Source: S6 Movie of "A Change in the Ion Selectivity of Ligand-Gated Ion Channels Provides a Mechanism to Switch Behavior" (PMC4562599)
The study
The authors alter LGC-55, a tyramine-gated chloride channel of the nematode Caenorhabditis elegans, so that it should pass cations instead of anions. They put it back under its own promoter, which is active in neck muscles and some head neurons, and study behaviour.

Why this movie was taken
It tests the altered channel with tyramine released by the worm itself. The animal carries the altered version (LGC-55 cation-II) and the light-activated channel ChR2 in the tyramine-releasing RIM neurons (Ptdc-1::ChR2). Blue light is used to activate RIM. The view is a single greyscale panel at high magnification, with no fluorescent marker to follow; a printed label, "blue light on", marks stimulation. The methods describe young adults in an lgc-55 null, unc-3 mutant background (unc-3 limits backward locomotion so the head stays in view), filmed 10 s before and after a 2 s light pulse; the caption does not confirm these details for this clip. No clock or scale bar is given.

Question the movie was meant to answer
Does the length, shape or movement of the head and neck change when the blue light is on, and if so, how?

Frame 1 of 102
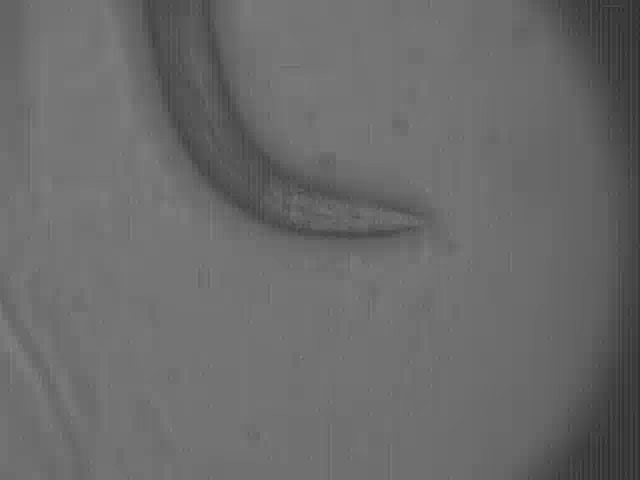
The worm is at its unstimulated baseline: no "blue light on" label is printed, so ChR2 in RIM should be closed and this posture reflects ordinary motor activity. The tapering, paler end is probably the head, where the pharynx fills the body and lets light through, and the darker tissue behind it is probably intestine. The body curves smoothly into an extended, nearly straight head and neck, with no obvious local shortening or thickening.

Head bends normally come from head motor neurons that contract dorsal and ventral muscles alternately against a pressurised, elastic body. In wild-type worms, touch-evoked escape activates RIM, which releases tyramine. Tyramine opens LGC-55, and the chloride current hyperpolarises neck muscles and certain head neurons, relaxing the neck and suppressing head swings while the worm backs up.

Here the receptor should pass cations, so the same tyramine should depolarise those cells. If neck muscles on all sides are excited together, the head should shorten rather than bend; uneven excitation, or action through neurons, could bend it instead. Ptdc-1 is also active in RIC neurons, which make octopamine, so light may not act through RIM alone. A single frame cannot show whether the head is swinging, so the coming frames must establish that baseline.

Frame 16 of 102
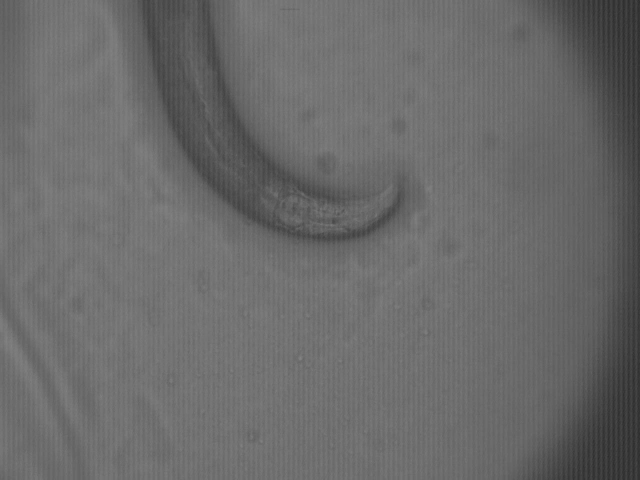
The worm is actively bending its head with no light stimulus, so the motor circuit for head swings works at baseline. The nose starts nearly straight and curls steadily into a hook toward the inner side of the body's existing curve, while the neck and body behind stay almost in place. Muscles on that inner side are probably shortening while those opposite relax or lengthen, driven by head motor neurons. The worm lies on its side, so this is a dorsoventral bend, but the frames do not show which side is ventral.

A stationary body with a mobile head fits the reported unc-3 background, since UNC-3 is needed for ventral cord motor neurons that drive body movement. A rounded structure at the back of the pale region is probably the pharynx's terminal bulb, which strengthens the head identification.

The nose sits closer to the bulb mainly because the head is curved; symmetrical shortening is not evident. Later bending under light must therefore be judged against this spontaneous movement.

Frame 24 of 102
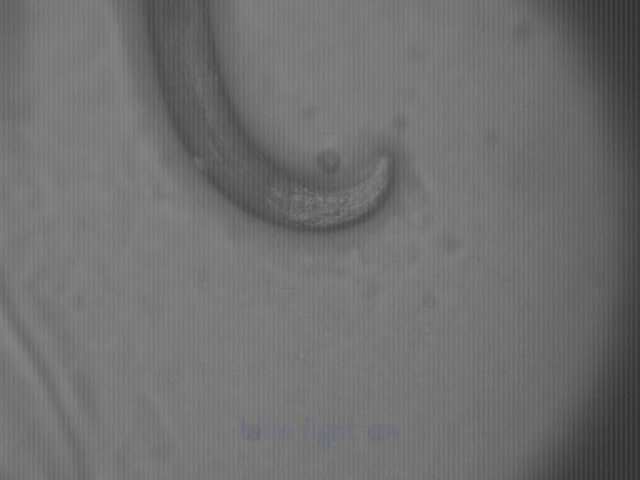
The tyramine-releasing RIM neurons are probably just being recruited: the "blue light on" label begins to appear and, in the same image, the whole field brightens by about 5%, which suggests that the stimulus has reached the worm. The head's bend was already deepening before this, with the nose curling further inward, so head motor neurons probably began this swing. Its continuation cannot yet be credited to light.

At onset the head looks slightly stubbier, with its tissue bunched between the bulb and nose. That would fit early shortening by neck muscles on both sides, but the bulb outline has blurred with a focus shift and the curve foreshortens the head, so I would not call it contraction yet.

Underneath, ChR2 should depolarise RIM within milliseconds, triggering tyramine release. Because LGC-55 is itself the channel, with no slow second-messenger step, the cation version should excite neck muscles soon after tyramine arrives. Light-driven shortening should now bring nose and bulb closer along the head's midline, and thicken the neck, beyond what bending explains.

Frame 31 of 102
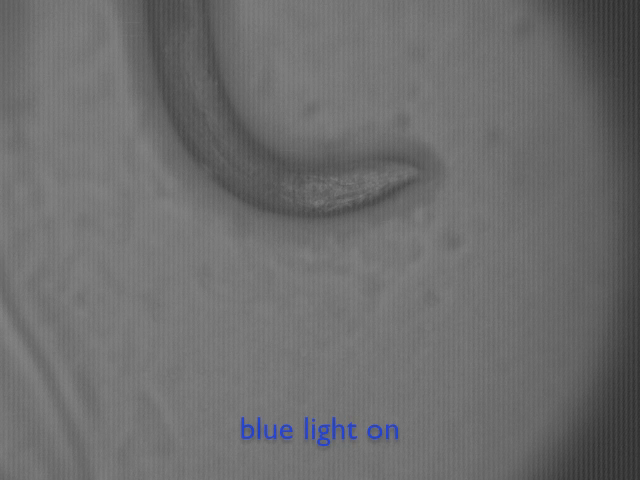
The worm is unbending its head as the stimulus label strengthens, still short of full strength: the nose opens only slightly out of its hook at first, then swings quickly outward until the head is nearly straight, while the neck shifts a little toward the inner side of the body curve. Muscles on the inner side have probably relaxed while those opposite shortened, ending the earlier swing.

The tissue between bulb and nose now looks extended and tapering, without clear shortening or neck thickening, so the stubbiness noted at onset was probably the curved posture rather than contraction.

If tyramine is already acting, near-equal excitation of neck muscles on both sides could cancel the bend, but that should also shorten the head. An ordinary return swing, an effect through head neurons, or the worm's own blue-light avoidance response could produce the same straightening. In the companion movie, a wild-type worm with ChR2 in RIM also straightens its head at this stage of the light, so straightening alone does not reveal the altered channel.

The label fades in gradually, but the field brightened abruptly as it first appeared and has stayed brighter than before, so the light has probably been on since then. The unbending therefore follows onset closely.

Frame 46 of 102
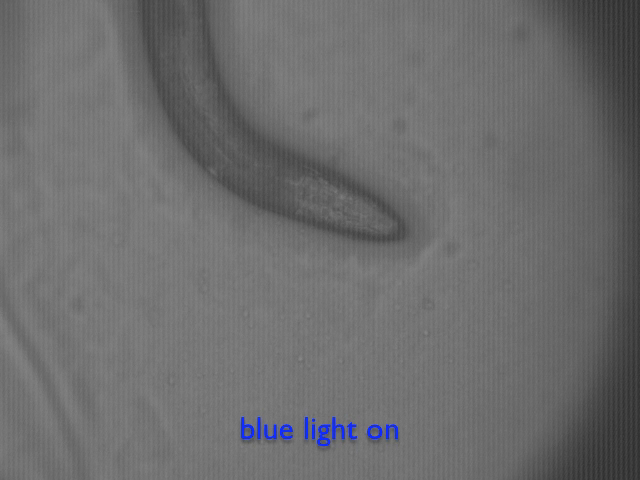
The worm's head now shortens and thickens under the blue light, the first good sign that neck muscles on both sides are contracting together. The outward swing finishes quickly, carrying the nose past straight toward the outer side of the body curve. The nose then draws back gradually toward the rear of the pale pharyngeal region, which moves much less. The head changes from a slender taper to a broad, blunt cone, roughly a tenth shorter, while becoming straighter, so bending cannot explain the shortening.

Tyramine from RIM probably opens LGC-55 cation-II on neck muscles, and the cation current depolarises them; excited head neurons could add drive. In a fluid-filled body, shortening along the axis pushes tissue outward. Wild-type LGC-55 would instead be expected to relax the neck.

Some bluntness could come from the nose tilting into focus, and blue-light avoidance remains possible. Re-extension after light-off would strengthen the case.

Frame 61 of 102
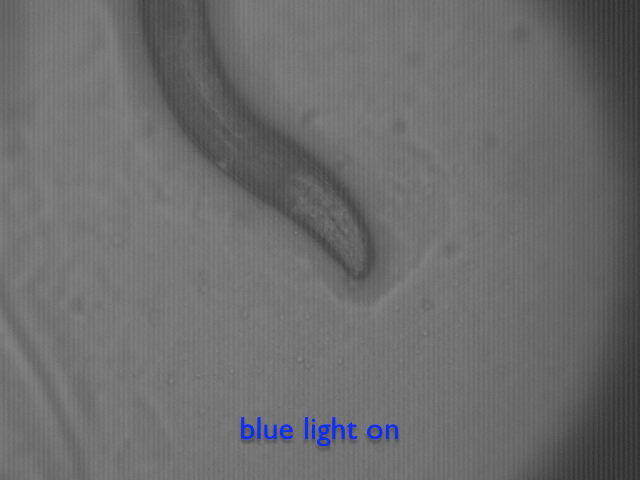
The worm's head now bends under continued blue light, so the response is not a symmetrical shortening alone. The head first stays short and blunt with the nose turning only slightly, then curls quickly toward the outer side of the body curve, giving head and neck an S shape. The pale pharyngeal region stays about as short as before along its midline, so the contraction seems to be held, without clear further shortening.

Muscles on the outer side have probably shortened more than those opposite. Head motor neurons could add this swing to a shared tyramine-driven contraction, or LGC-55 cation-II could excite muscles or head neurons unequally. Either way, head bending is not suppressed, unlike the reported wild-type response to tyramine.

The swing reverses the pre-light bend, so a spontaneous swing remains possible, as does blue-light avoidance. The neck shifts slightly toward the inner side, probably as a mechanical reaction to the head pushing outward.

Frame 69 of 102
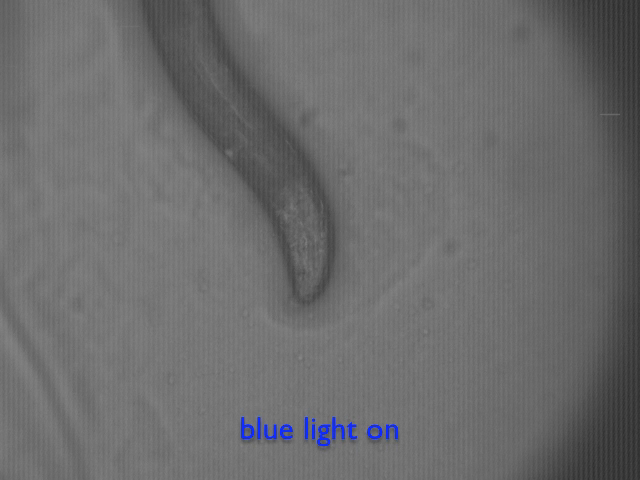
The worm is swinging its whole head and neck farther toward the outer side of the body curve while blue light stays on, so its bending muscles can still shorten unequally. The nose leads by curling more sharply; the bend then spreads back, and the sharp curl at the tip becomes a longer, smoother arc. The neck behind shifts toward the inner side and the body's original curve flattens, as expected if outer-side muscles contract farther back, although the head pushing against the agar could produce the same counter-shift.

The head keeps its blunt, thickened form: the midline from the bright neck spot to the nose is no longer than before, perhaps a few percent shorter, and the head is about as wide. The shortening is therefore held through the swing, without clear deepening or relaxation. LGC-55 cation-II could be keeping neck muscles or head neurons excited, with head motor neurons adding a bend. An ordinary swing or blue-light avoidance would look similar, so behaviour after light-off remains the more informative test.

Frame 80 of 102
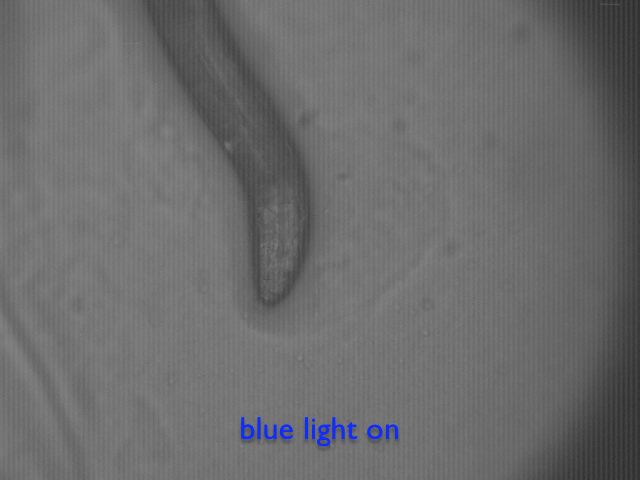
The worm keeps swinging its head toward the outer side of the body curve, but the bend now sits farther back, in the neck. The nose sweeps steadily outward while its earlier curl opens into a nearly straight, evenly tapered head; it turns slightly outward again only at the end. The neck behind follows into a clearer kink. Outer-side neck muscles are thus probably shortened while left-right drive within the head becomes more balanced.

That is ordinary behaviour for a head bend spreading backward, but shared excitation through LGC-55 cation-II could also straighten the head by stiffening both sides. Length argues little either way: the pale pharyngeal region looks at most slightly shorter, with a blurred rear edge, and a bright spot on the neck stays about the same distance from the nose. The early shortening therefore has not deepened into a strong, progressive contraction, and tyramine-driven excitation, if still present, leaves the neck free to bend. The light label is still on, so recovery remains untested.

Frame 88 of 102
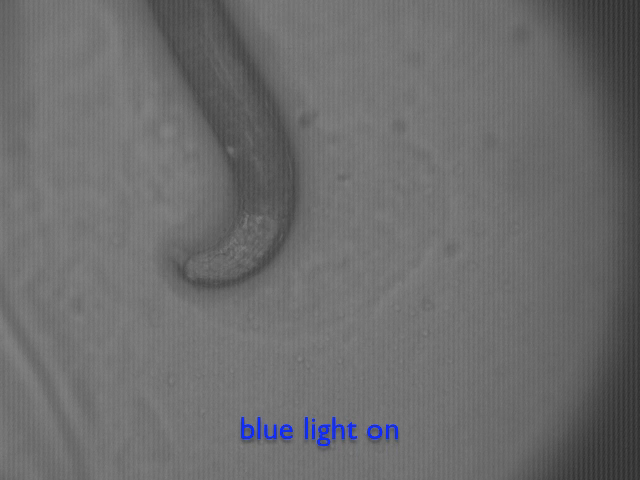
The worm bends its head harder toward the outer side of the body curve while blue light stays on, so strong one-sided contraction is still possible. The nose leads, sweeping slowly at first and then faster, until the nearly straight head becomes a smooth hook at close to a right angle to the neck. Muscles on that side have probably shortened while those opposite lengthened. The neck just behind moves slightly the same way, reversing its earlier shift toward the inner side.

The straight head in the last note was therefore brief, which weakens the idea that symmetrical excitation was stiffening it. Along its curved midline, the pale pharyngeal region is about as long as before; the nose has come closer to the neck by bending, not by clear further shortening.

LGC-55 cation-II could be exciting muscles or head neurons unequally, but a spontaneous swing, comparable to the pre-light hook on the other side, or blue-light avoidance would look similar. Suppression of head bending, as reported for wild-type LGC-55, is plainly absent.

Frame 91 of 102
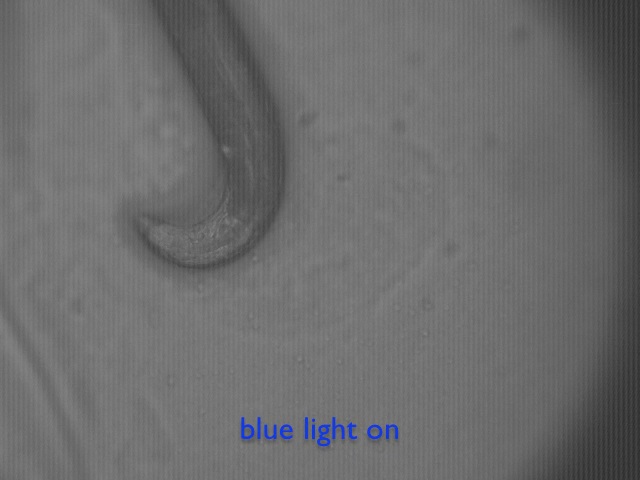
The worm curls its head still farther toward the outer side of the body's original curve and, at the same time, its head lengthens and tapers again, so the overall shortening appears to be easing. The right-angle hook becomes a tight one whose nose points partly back along the neck. The nose makes a large sweep over this short interval and the neck just behind follows the same way, while the bright spot farther back barely moves, so the bending is concentrated at the head and front of the neck.

Muscles inside the hook are probably shortening strongly while those opposite are stretched. Fine bright lines now gather at the inner corner, as expected if tissue there is compressed, while the outer edge remains smooth. Along the curved midline, however, the distance from the neck spot to the nose grows by roughly a tenth, and the blunt nose becomes pointed. Shared contraction around the head has probably eased while one-sided drive persists. The nose returning to focus could account for part of this.

LGC-55 cation-II could be biasing this swing by exciting muscles or head neurons unevenly, but so deep a bend could also be spontaneous or part of blue-light avoidance. The label only starts to dim here and the field stays bright, so the easing probably begins with light on, not as a light-off recovery.

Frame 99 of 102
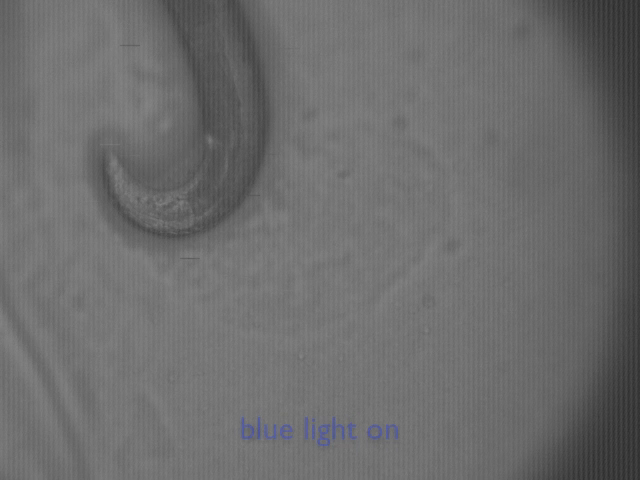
The worm keeps deepening its outward head bend as the stimulus label fades, so the one-sided contraction has not relaxed. The nose sweeps back until it lies roughly level with the bright neck spot, and the sharp inner corner opens into a rounder U as the neck follows toward the same side. The bend is therefore shared over more of the head and neck, probably because muscles farther back on that side have joined in. The far side of the U also draws back toward the body, as expected when the curve tightens and takes in more of the neck.

The head stays pointed and lengthens a little more: along the curved midline, the neck spot and nose are now about as far apart as at light onset. The early shortening has therefore probably been lost, within the uncertainty of tracing so sharp a curve.

The label is fading, but the field remains as bright as earlier in the stimulus; in the wild-type companion movie it dims only once the label has almost gone. ChR2 is thus probably still being driven here, and recovery after light-off is not shown. Early bilateral shortening remains the best candidate for LGC-55 cation-II action. This late swing could be spontaneous, blue-light avoidance, or tyramine acting through SER-2, which helps wild-type worms make deep ventral turns (PMC3614513).

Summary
RIM neurons carrying ChR2 should fire in blue light and release tyramine. LGC-55 cation-II should then depolarise neck muscles and some head neurons, where the native chloride channel would inhibit them. None of these steps is visible; the movie shows only movement. With no clock, times are frame numbers.

Before light (1–23), the worm bent its head toward the inner side of its body curve while its body barely moved, so its head motor circuit was working. At frame 24 the label appeared and the field brightened. By 31 the head had straightened, still slender. By 46 it had passed straight and become about a tenth shorter and visibly blunter, which probably reflects contraction of neck muscles on both sides. It stayed short and blunt to 88 while bending outward into a hook. At 91 the head lengthened and tapered again, and by 99 it was about as long as at light onset, with the bend spread into the neck as a deep U. The label was fading, but the field stayed bright to the last frame, so the light was probably still on and recovery was not filmed.

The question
Partly answered. The head and neck change during light: the head is shorter and blunter at 46–88 than before light or at 31, including when it is nearly straight, as expected if tyramine now excites neck muscles. The shortening is modest, and focus and head tilt affect its measurement. Head movement is not suppressed: the head swings outward and bends deeply at 88–99. In the companion movie, a wild-type worm with ChR2 in RIM also straightens its head under light, but then keeps it long, pointed and almost free of head swings. That contrast supports a reversed effect on neck muscle, though it compares one animal with one. A spontaneous bend precedes light, blue-light avoidance is possible, and there is no light-off period, so this movie alone cannot show that tyramine or the altered channel caused either change.

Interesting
First, the shortening appears early and eases at 91–99, probably before light-off. ChR2 or receptor desensitisation, or falling tyramine release, could explain this. Confidence is moderate that the head re-extends, because the trace from a neck landmark to the nose and the nose's shape agree, and low for the cause. Muscle calcium imaging with head-length tracking, using light and applied tyramine separately, would test it.

Second, the outward bend starts at the nose, spreads into the neck and becomes deeper than the bend before light. It could be unequal excitation of the two sides or the start of an escape-like turn. In wild-type worms that turn is ventral, and tyramine deepens it through another receptor, SER-2 (PMC3614513), which the lgc-55 mutation should leave intact. Tyramine also lowers activity of the RME head neurons through SER-2, which may free the head to bend (PMC6062986). I am confident of the bend but not its cause. Scoring bend direction against the vulva, in worms with and without retinal, cation-II and SER-2, would help.

Third, the neck first shifts opposite to the head, then its front follows it. This could be mechanical reaction or spread of neck muscle activity. Confidence is moderate for the sequence and low for the mechanism. Dorsal and ventral muscle calcium imaging in restrained and free heads could separate them.

